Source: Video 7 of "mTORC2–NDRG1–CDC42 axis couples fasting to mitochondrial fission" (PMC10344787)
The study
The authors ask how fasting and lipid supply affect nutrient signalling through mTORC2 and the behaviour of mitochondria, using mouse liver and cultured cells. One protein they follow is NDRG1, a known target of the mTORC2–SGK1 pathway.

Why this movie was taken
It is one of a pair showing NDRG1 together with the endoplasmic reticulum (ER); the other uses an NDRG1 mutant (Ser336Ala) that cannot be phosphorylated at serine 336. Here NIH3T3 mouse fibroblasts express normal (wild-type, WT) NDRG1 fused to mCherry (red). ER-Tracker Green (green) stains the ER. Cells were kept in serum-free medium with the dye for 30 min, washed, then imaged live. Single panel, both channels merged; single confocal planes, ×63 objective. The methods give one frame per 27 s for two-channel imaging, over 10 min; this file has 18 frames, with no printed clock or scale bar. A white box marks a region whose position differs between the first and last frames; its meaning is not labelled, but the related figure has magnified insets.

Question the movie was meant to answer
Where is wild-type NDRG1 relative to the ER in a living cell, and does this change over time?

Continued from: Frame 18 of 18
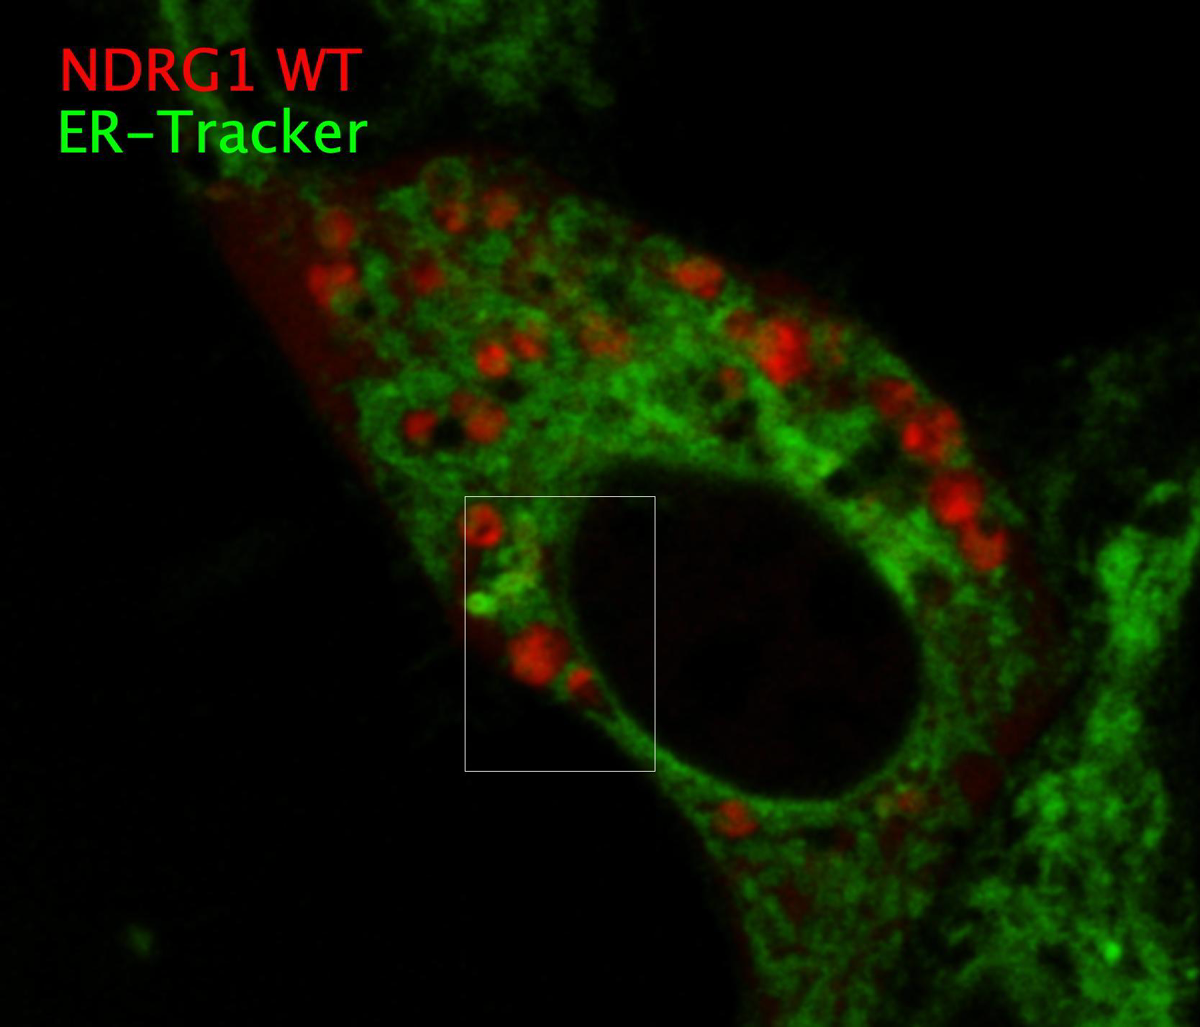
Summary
NIH3T3 fibroblasts organise their cytoplasm around a continuous ER, through which other organelles move. In this cell, wild-type NDRG1-mCherry concentrates in rounded bodies within or against the ER, with a weaker pool in ER-poor peripheral cytoplasm and little in the nucleus. During the first 80 s, a small body leaves its cluster beside the nucleus, and its large neighbour starts to shift the same way. By about 160 s the large body has also separated, moving in steps that probably reflect motor transport. Between about 160 and 190 s the small body reverses direction. Its track is uncertain near 325 s, but a small body lies close to the large one from about 380 s to the end (about 460 s), nearly touching only at about 430 s and never merging. In the edge row, one pair meets and parts, which fits transient docking; another pair becomes one compact body after about 245 s, by fusion or because one left the plane. ER-Tracker within the bodies falls through the first half of the movie and stays low, while the ER itself brightens. Crescents, and finally a clear ring of NDRG1 around a dark centre, favour membrane-bound compartments, probably endosomes or lysosomes; NDRG1 binds recycling endosomes in other cells (PMC1952073). The ER keeps its overall perinuclear layout.

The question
The movie answers the question partly. Wild-type NDRG1 is mainly in discrete bodies embedded among the ER in every frame, rather than spread along the ER network. Overlap with ER-Tracker is patchy and clearest in frames 1 to 4. It then declines: signal inside the bodies, relative to the ER outside them, falls from about 0.85–0.9 to about 0.6 by frame 10 and 0.5 at the end. Individual contacts also change, as bodies separate, reverse and regroup (frames 7, 10, 16 and 18), while the general ER neighbourhood persists. In a cell this full of ER, proximity may be partly unavoidable. Single planes cannot resolve membrane contact, and the movie does not report phosphorylation. The single serine 336 mutant cell in the companion movie also has mobile NDRG1 bodies among ER, so the effect of serine 336 requires comparison across many cells.

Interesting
1. ER and NDRG1 bodies withdraw together from the tapering end, mainly between frames 10 and 16, leaving diffuse NDRG1 at the tip. Shared microtubule-dependent positioning could explain this. Confidence is moderate, because focus also shifts. Volumetric imaging with a microtubule marker, with and without nocodazole, would test it.

2. ER-Tracker inside the NDRG1 bodies drops by about a third, mostly between frames 4 and 10, while the ER outside brightens by about a sixth. In the large body near the nucleus it falls to roughly a third of its starting value with no loss of NDRG1. ER contact may decrease, or enclosed dye may wash out or bleach in compartments that cannot exchange it with the ER. Confidence is high for the drop, low for its cause; the mutant cell shows a smaller, more irregular fall, so it need not depend on serine 336. Three-dimensional quantification with a genetically encoded ER marker, LAMP1 and Rab7 would distinguish these; an ER-phagy reporter would test for engulfed ER.

3. Dark, rounded gaps lacking both markers lie among the ER near the edge row, beside NDRG1 bodies (frames 10 and 18), and similar gaps occur in the mutant cell. They could be lipid droplets, vacuoles or mitochondria, although mitochondria in the companion wild-type movie are mostly short rods. Confidence is high that the gaps exist, low about their identity. Neutral-lipid, endosomal and mitochondrial markers, or correlative electron microscopy, would identify them.

